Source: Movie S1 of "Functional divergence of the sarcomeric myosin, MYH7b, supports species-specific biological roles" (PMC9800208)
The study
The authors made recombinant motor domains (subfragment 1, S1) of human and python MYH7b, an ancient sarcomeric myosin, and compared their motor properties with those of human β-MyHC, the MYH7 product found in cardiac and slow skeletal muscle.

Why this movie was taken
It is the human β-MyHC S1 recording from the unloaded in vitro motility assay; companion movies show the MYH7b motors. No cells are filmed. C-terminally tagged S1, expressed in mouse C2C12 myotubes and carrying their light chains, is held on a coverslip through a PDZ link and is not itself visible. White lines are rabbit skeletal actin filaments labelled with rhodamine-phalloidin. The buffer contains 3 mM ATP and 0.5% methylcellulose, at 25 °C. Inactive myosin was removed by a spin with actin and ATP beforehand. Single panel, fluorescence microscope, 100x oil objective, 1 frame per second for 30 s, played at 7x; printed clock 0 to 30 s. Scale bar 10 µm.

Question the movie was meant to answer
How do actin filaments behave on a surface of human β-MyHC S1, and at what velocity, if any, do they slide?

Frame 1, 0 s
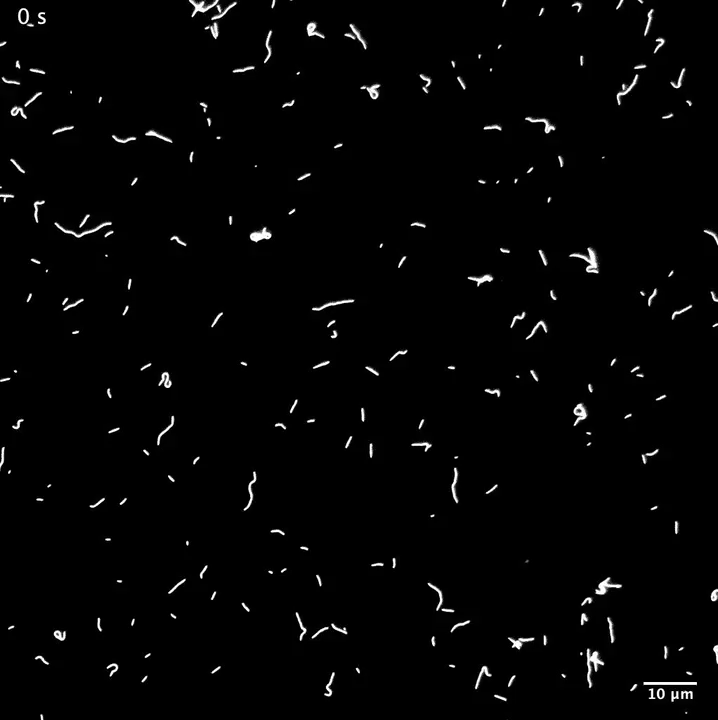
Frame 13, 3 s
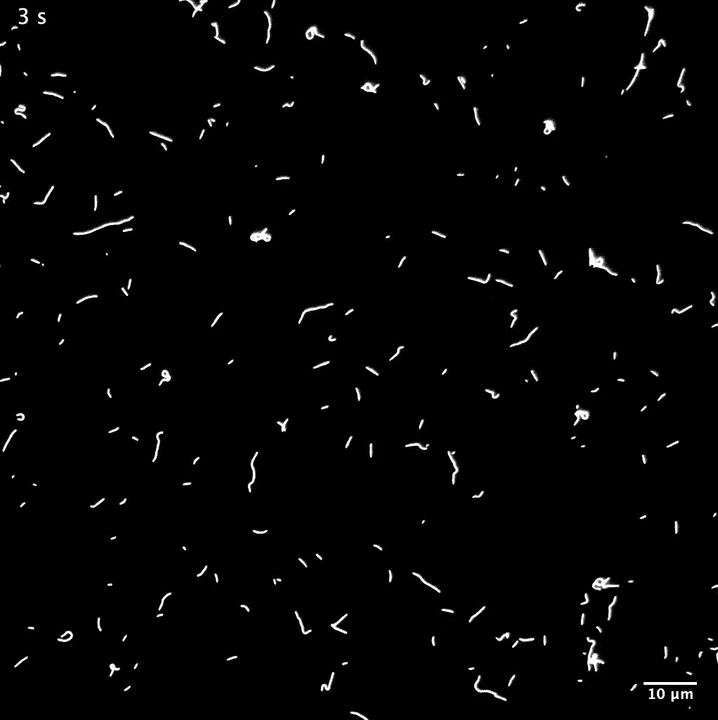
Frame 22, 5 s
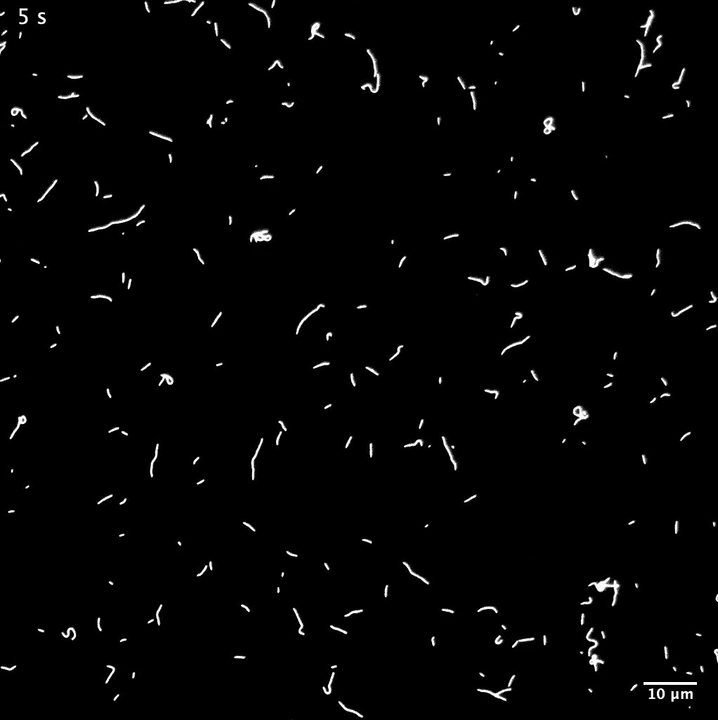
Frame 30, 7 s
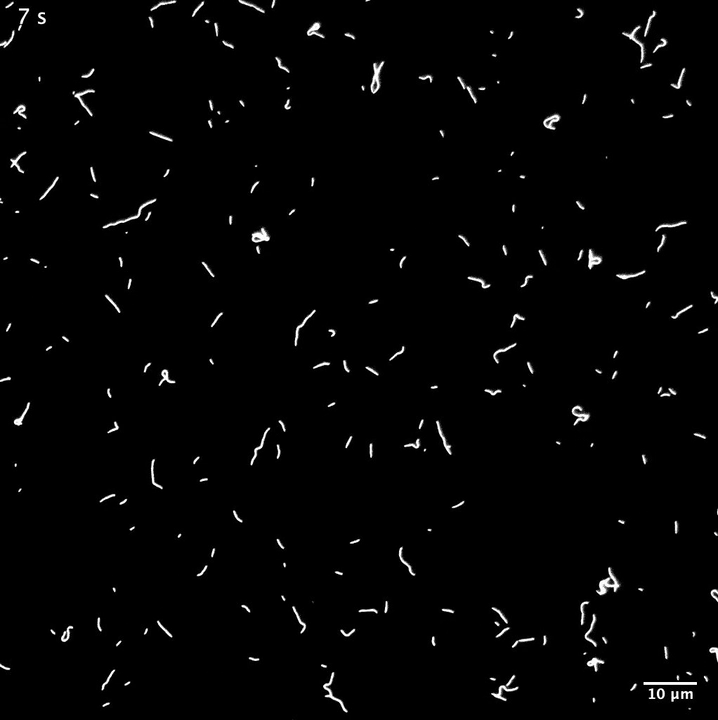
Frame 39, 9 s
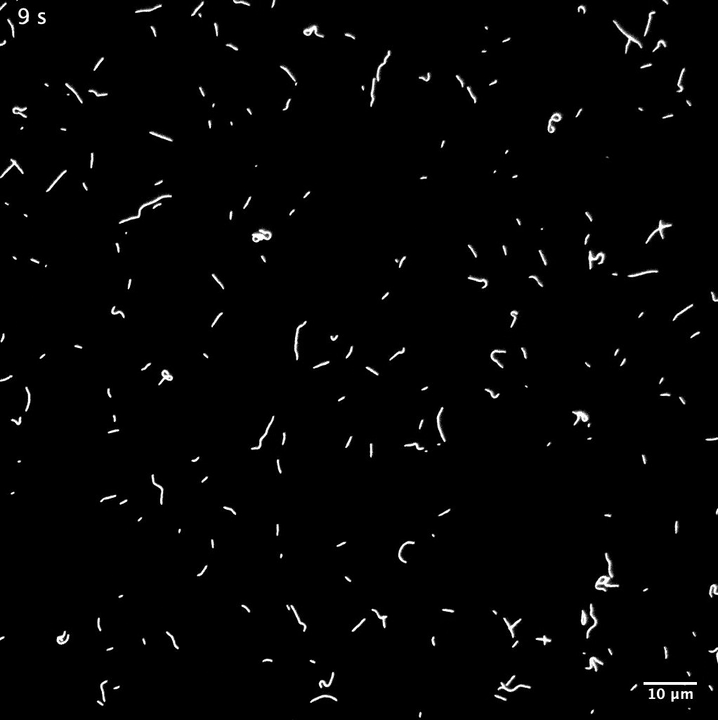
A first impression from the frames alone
A held actin repeatedly curls and uncurls in place, like a small motor-driven beating filament. Seen: this hook stays within about its own length for 30 s while alternating between an open hook or wave (0, 10, 17-18, 26-27 s) and a closed loop (8-9, 14-16, 22-23, 29 s). The notes say only that such coils 'changed shape'. Established: a filament pinned at its front and pushed by motors behind can buckle, rotate or beat. Inference: the returns to a loop suggest repeated buckle and release, so trapped actins could report local motor force and attachment stiffness. The intervals between loops are only a few frames long, so true periodicity is not shown.

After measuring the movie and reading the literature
Pinned actin filaments beat like tiny tails
In one movie of actin on human heart myosin, 10 of 13 held filaments tested beat with a rhythm of about 5 to 9 seconds (clear-cut in 5), and in the best case the bend runs steadily from the stuck part to the free tip.

When a gliding actin filament meets something that will not let go, the myosins behind the block should keep pushing. The first reader noticed one small hook that curled and uncurled, and warned that a rhythm was not shown. For that hook it can now be shown.

What cannot be tested comes first. The paper has no zero-ATP movie, no faster recording and no titration, so motor drive, the nature of the clamp and any use as a force gauge remain inferences.

What is seen: after removing display duplicates the movie has 31 images, 1 s apart. The hook is one filament, with length conserved in 29 of 31 traces. Its base is fixed to about 1 degree while the tip swings widely. One period, 6.9 s, explains 87% of the angular variance, the phase advances one way through about 4.4 cycles, and neither shuffles nor autoregressive noise reach that fit. The motion is a continuous wave from the stuck part to the tip, at about 0.54 um/s, rather than a buckle that snaps open.

It is not alone, but it is not universal. Of 13 held filaments, 5 beat smooth random noise at the 99% level and 5 more only at p<0.05, uncorrected; 3 do not. In the 4 strong traced filaments the wave moves at 0.38-0.56 um/s, roughly half the free gliding speed of 1.0-1.1 um/s. Why half is unknown.

Which end is held was seen twice, in filaments outside the tested set: one arrives, its front stops and its tail starts to wave; another leaves straight-segment first. This fits motors pushing a tail against a clamped front.

In the MYH7b movies 0 of 15 held filaments show a period above noise, although the hook slowed twofold is still detected. Yet only 3 of those 15 had a comparable mobile tail; most seem held along their length. With one movie per motor, the isoform contrast is a lead only.

The source paper reports velocity alone in the passages, Fig. 2B, Fig. S3 and Table S5 that I checked. Beating of pinned filaments is already known: PMC12056559 simulates it and cites 1995 experiments, which I could not open. What remains new is the measured period and wave speed on human cardiac myosin. Next: 10 or more frames per second for minutes, defined clamps, ATP and density titration, and matched free tails on MYH7b.

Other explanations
1. Random thermal or irregular wobble: rejected for 5 of 13 filaments at the 99% AR(1) level (p 0.005, the floor of 200 surrogates); not rejected for 3 of 13; marginal for 5. For the hook below 1%.
2. Successive different filaments at one site: for the hook, conserved length in 29 of 31 images and a fixed base exclude it. Below 1%.
3. Display or drift artefact: duplicates removed, static neighbours, periods differ between sites. About 1%. Intensity not used, since contrast is heavily processed.
4. Aliasing of a faster beat at 1 Hz: cannot be tested with this movie. Against it: successive images are smoothly related and the apparent wave is slower than gliding. About 3%.
5. Flow-driven flapping: tails point in many directions. About 1%.
6. For the MYH7b absence: an isoform effect, or simply filaments held along most of their length, fewer filaments, or different active-motor density. Only 3 of 15 have comparable free tails, so the second reading is at least as likely. Periods near or above 20 s cannot be tested in 30 s.

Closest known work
Nearest opened: PMC12056559, Khosravanizadeh and Dmitrieff 2025, simulations of a pinned actin filament on a motor bed. Same: pinned end, motor buckling, rotation or beating; stalled motors near the pin act as a clamp; motor detachment properties set the regime. It states that beating of filaments was observed experimentally, citing Bourdieu et al. 1995 (two papers, not openable here), so the phenomenon itself is known. Different: simulation; no beta-MyHC or MYH7b; no wave speed in the passages read. Left as new: period and wave speed measured on human beta-MyHC S1.
Tried, not open, known only as citations: PMC10912927 (wave-like oscillations of clamped microtubules on dynein), PMC7211483, PMC5721157, PMC1282154, PMC10312380.
PMC9719553 (abstract only): microtubules pinned at the leading tip on kinesin bend strongly and break; no beat in the abstract.

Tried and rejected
Went against the reading: under AR(1) noise the count fell from 11 of 13 (shuffle) to 10 of 13 at p<0.05 and 5 of 13 at 99%; (658,45), (490,391) and (65,635) fail. (490,391) also gave an outlying wave speed, 1.07 um/s. Image PCA did not exceed shuffles for (680,75) (0.21 vs 0.24), though its contour trace does. Autocorrelation found no recurrence peak at 6 of 14 sites, including (580,416). PC1-PC2 phase on images was unreliable except for one coil.
Scaling of period with free length: not testable, tails cluster at 1.3-2.0 um.
MYH7b: python (7,660) had a lag-4 recurrence but fails tracing (p 0.28); python (147,288) swings widely (tip SD 54-59 deg) without a period (p 0.25) and neighbours touch it; human (696,223) swings (SD 35 deg) without a period (p 0.69). Slow fits of 15-20 s there cannot repeat in 30 s.

